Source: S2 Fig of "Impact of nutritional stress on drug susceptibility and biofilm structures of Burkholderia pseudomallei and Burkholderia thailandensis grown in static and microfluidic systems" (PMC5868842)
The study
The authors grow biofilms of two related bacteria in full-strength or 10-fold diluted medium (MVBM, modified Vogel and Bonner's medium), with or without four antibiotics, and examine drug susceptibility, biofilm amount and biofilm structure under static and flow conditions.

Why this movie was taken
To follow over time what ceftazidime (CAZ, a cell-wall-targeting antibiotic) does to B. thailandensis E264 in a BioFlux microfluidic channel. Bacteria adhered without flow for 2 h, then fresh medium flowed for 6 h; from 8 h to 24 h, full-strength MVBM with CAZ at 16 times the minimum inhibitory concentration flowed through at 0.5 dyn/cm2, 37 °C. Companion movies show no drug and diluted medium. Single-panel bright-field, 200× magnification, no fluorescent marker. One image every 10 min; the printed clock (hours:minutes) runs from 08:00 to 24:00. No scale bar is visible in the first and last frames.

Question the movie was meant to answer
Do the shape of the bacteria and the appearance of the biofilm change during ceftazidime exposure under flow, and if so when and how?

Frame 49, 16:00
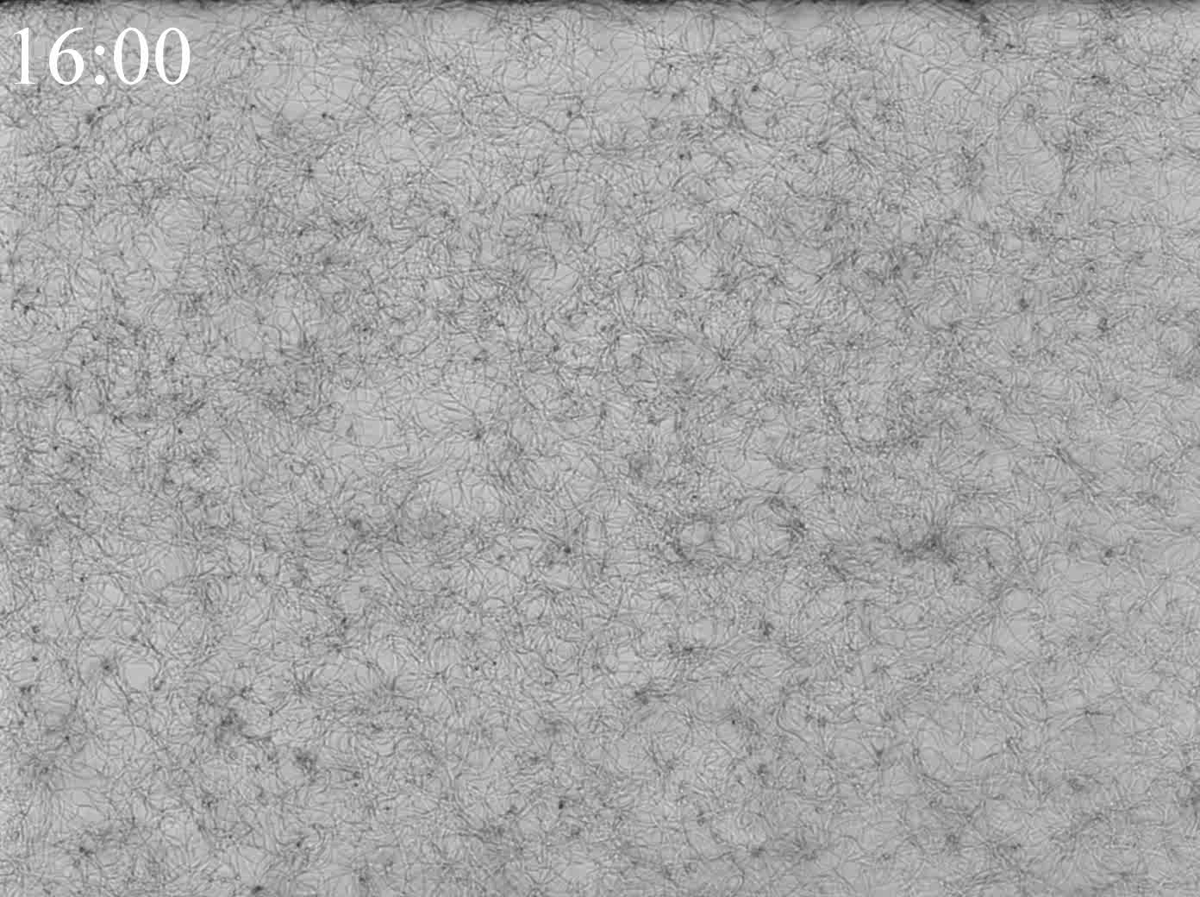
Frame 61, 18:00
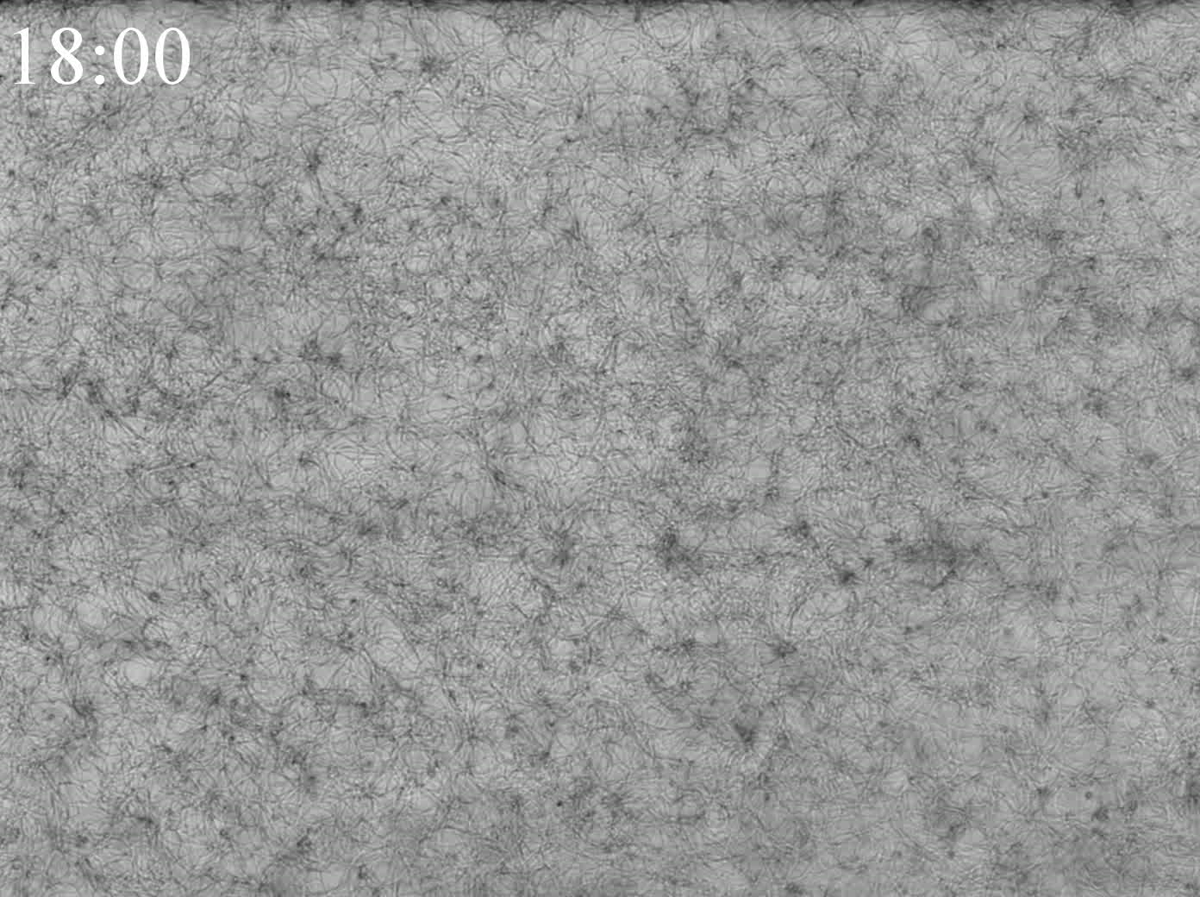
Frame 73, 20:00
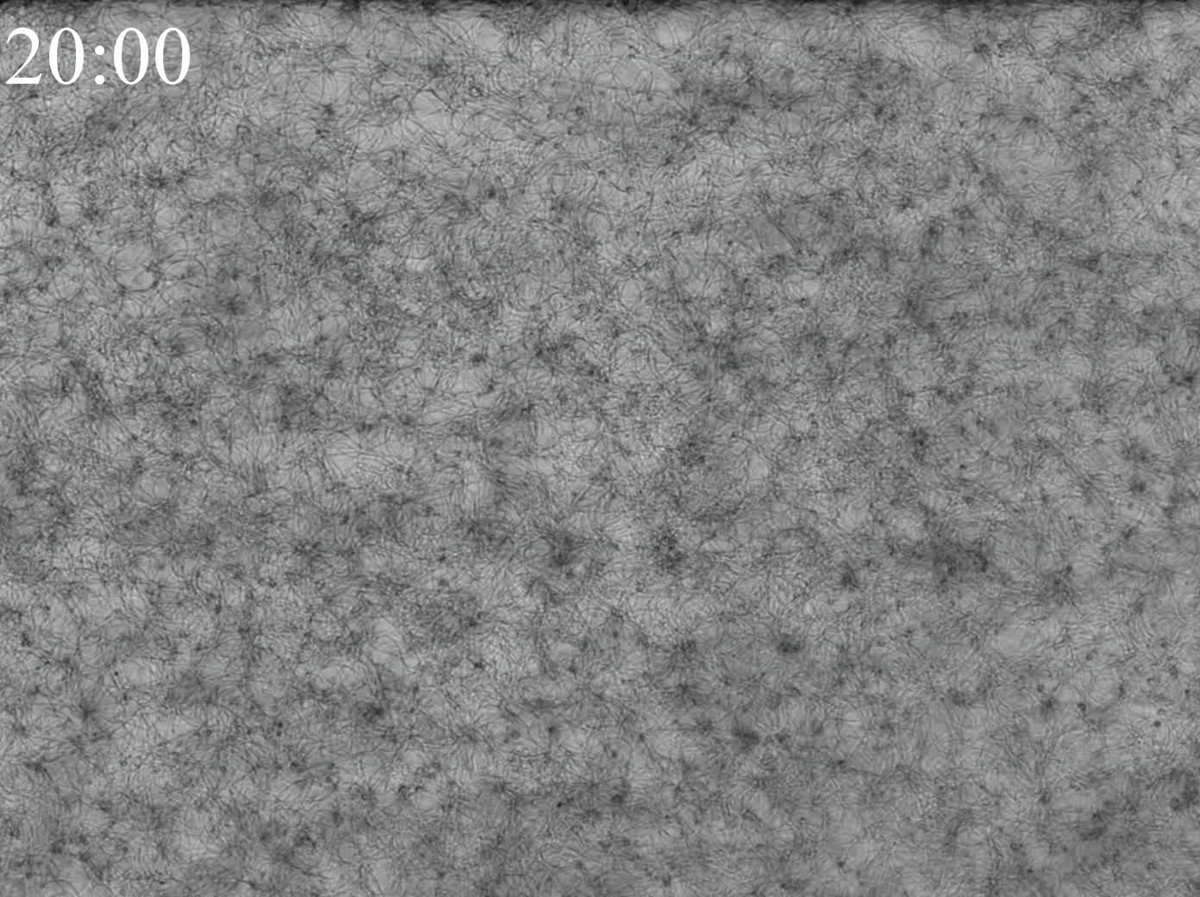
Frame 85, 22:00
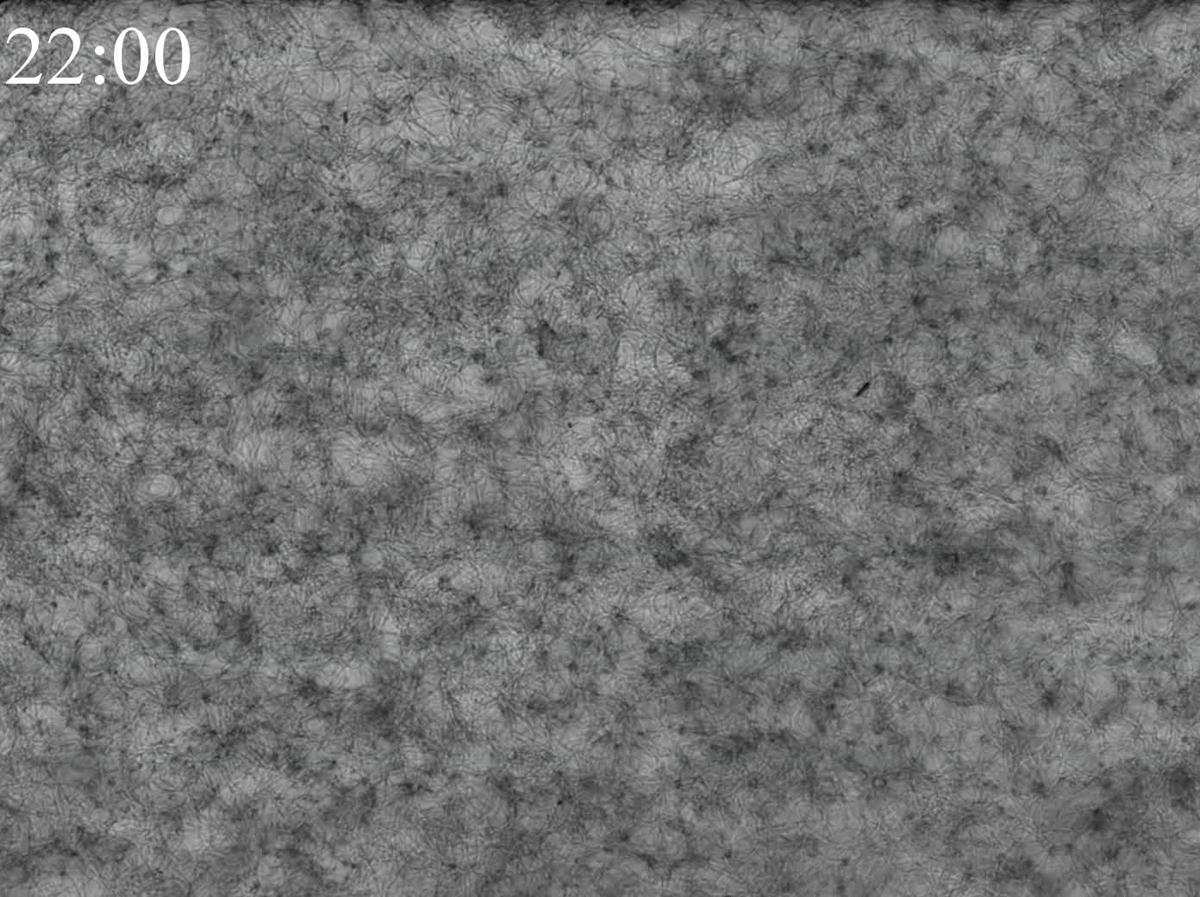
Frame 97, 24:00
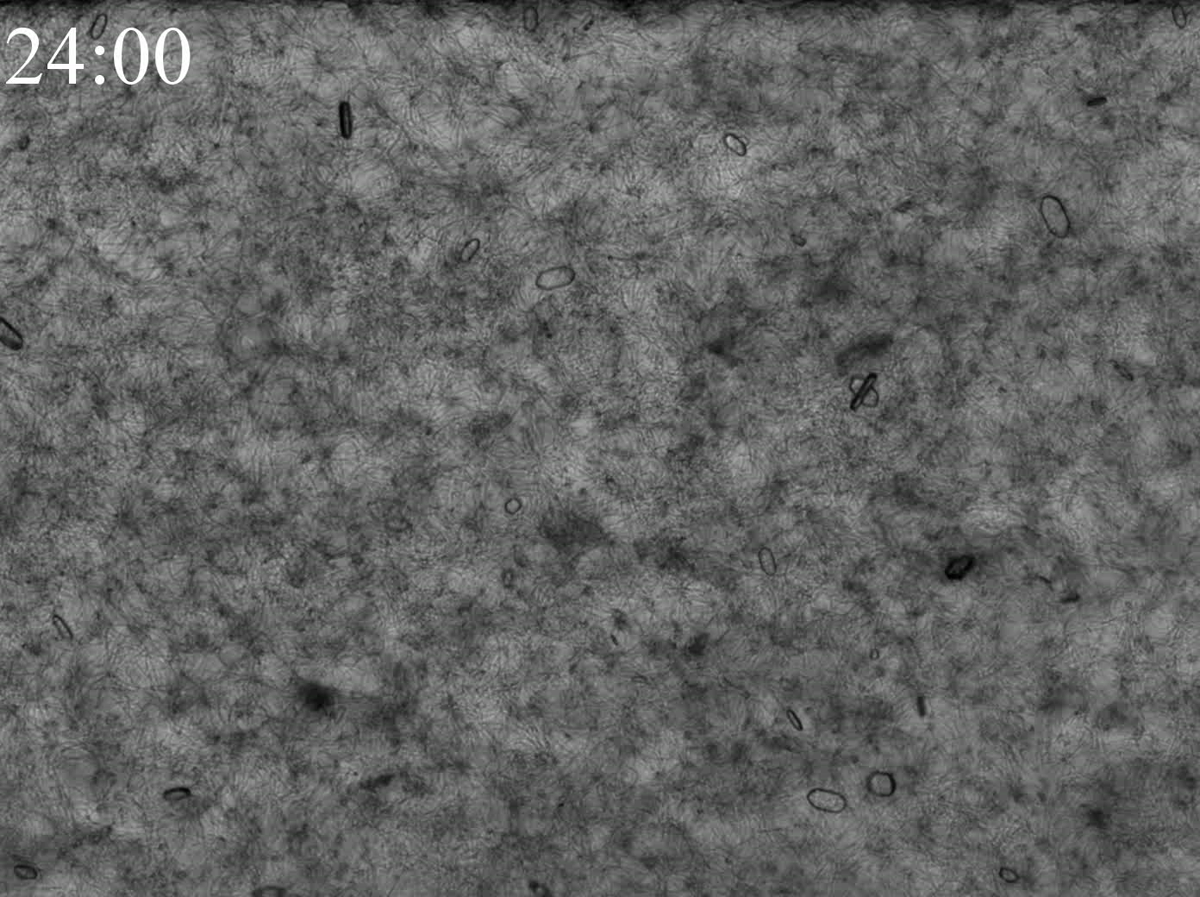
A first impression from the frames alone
Crystals grow quickly and then nearly stop, although fresh medium keeps flowing. Seen: the bar near the channel edge is a short mark at 22:00, clearly longer by 22:30 and 23:00, and thick and dark by 23:30, but changes little by 24:00. Neighbouring ovals also change little between 23:30 and 24:00, and few new bodies appear after 23:00. Inference: a burst followed by slowing suggests that supersaturation built up and was then drawn down. Under constant perfusion this favours a limited local store, such as solute trapped in the mat or released by cells in one episode, over steady precipitation from inflowing medium. It could mark a metabolic shift or hidden cell death at about 21:30.

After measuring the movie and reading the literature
Crystals in a drugged biofilm slow together
Late in ceftazidime treatment, in one field of one channel, roughly three dozen crystal-like bodies appear in the bacterial mat, and all ten that could be measured well, older and younger alike, grew less in the last half hour than in the half hour before; the cause is unknown.

Mineral identity, pH, viability, flow and a replicate are all untestable here, so the cause of what follows is open.

In its last two and a half hours, the mat of filamentous Burkholderia thailandensis under ceftazidime acquires roughly three dozen faceted bodies. They stay in place and keep their orientation: ovals, a hexagon, edge-on bars, a crossed pair. Crystals are the best reading.

The first reader said they grow fast and then nearly stop. I fitted the rims of ten in every frame; synthetic rings in the same background were recovered to about half a pixel. All ten gained less length in 23:30-24:00 than in 23:00-23:30. Older bodies lengthened at 15.7 px/h at 23:00, 8.5 at 23:20 and 2.4 at 23:50. Seven still gained clearly; three gained about as little as the error. A rough volume gain halves rather than vanishes. Few new bodies appear after 23:00, perhaps four or five, but only by eye, since the automatic count failed.

The slowing mostly follows the clock. Bodies first fitted at 22:40-23:00 fell from 14.8 to 3.9 px/h alongside those up to an hour older. Clock time predicts rate better than age or size. This favours something shared fading, inferred to be supersaturation. Three results cut against strict synchrony: the named bar slowed from about 22:50, bar 14 slowed only weakly, and body 9 sped up until 23:30. With ten bodies, ageing of individual crystals is not excluded.

The reader's build-up and drawdown is thus partly supported. A dissolved store trapped in the mat is not: if medium flowed as stated, channel fluid should be renewed quickly by my estimate, so two hours of growth needs a continuing or bound source, or failed flow. No metabolic shift or death at 21:30 is visible; the mat darkens smoothly, as does the no-drug mat, though darkening would not reveal death.

None of three companion movies shows the bodies, by eye. Each is one field, so dependence on ceftazidime is unproven.

The source paper pictures the bodies in Fig 6 at 24 h but its text is silent. Bacteria-induced struvite of similar shapes is well known. What is left as new is the live growth record in this setting.

Verdict: a real slowdown in ten of ten measured bodies, probably ordinary mineral precipitation, cause undetermined. A pH reporter, flow tracer and Raman identification would settle it.

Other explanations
1. Each crystal slows with its own age or size (local diffusion). For: every fitted body decelerates; the bar slowed early, on its own schedule. Against: younger bodies slow at the same clock time; size gives R2 0.04 and the age term overlaps zero once clock is included. Not fully excluded. 0.2.
2. Measurement, codec or focus artefact. For: mat darkens; correlation dips at frames 85 and 97. Against: smooth decline over several frames; synthetic rings recovered to about 0.5 px. 0.03.
3. Not crystals (bubbles, giant cells). Against: facets, edge-on bars, crossed pair, fixed orientation. 0.05.
Within the shared-driving-force reading (conditional shares as above):
4. Steady supply spread over more surface. For: volume gain level across 22:30-23:30 (26072, 27685). Against: halves in the last 30 min (14764), though unseen thickening could hide some gain.
5. Medium ran out or channel clogged. For: gives burst then decay. Against: Methods state continuous flow. Untestable here.
6. Metabolic shift or hidden death at 21:30. For: timing only. Against: mat brightness falls smoothly (21:00 to 24:00: 122.7, 119.4, 114.7, 109.3, 105.8, 102.2, 99.2), the no-drug mat darkens too, and frame similarity shows no lasting change. Opacity would not reveal death, so this is weak evidence.

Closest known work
Nearest opened: PMC7794283 (passages): struvite induced by Microbacterium, coffin and tabular habits evolving over 3-15 days as pH and ammonium rise. Same: bacteria drive crystals of similar habit. Differs: organism, no flow, no drug, sampled batches rather than single crystals followed live. PMC4025044 (passages): biofilm-reactor bacteria form struvite, dead cells do not; on plates over days. PMC3495099 (passages): coffin and hexagonal struvite, habit depends on pH; Proteus in artificial urine. PMC5868842 (source, opened): pictures the bodies, says nothing of them. PMC8546246 (abstract only, not opened): Burkholderia glumae makes ammonia and alkaline medium; a possible route only. Left as new: per-crystal growth curves and a near-common slowdown in one ceftazidime-treated B. thailandensis mat. Searches found nothing closer.

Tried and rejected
Automatic blob count of new bodies: failed (42-49 in all sampled frames). Strip-profile length of bars: usable for body 0 to about 23:20 and at 23:40, for bars 12 and 14 longer, unusable for bar 5. Age or size as sole cause: disfavoured, not excluded. Visible mat transition at 21:30: not found. Artefact: disfavoured.

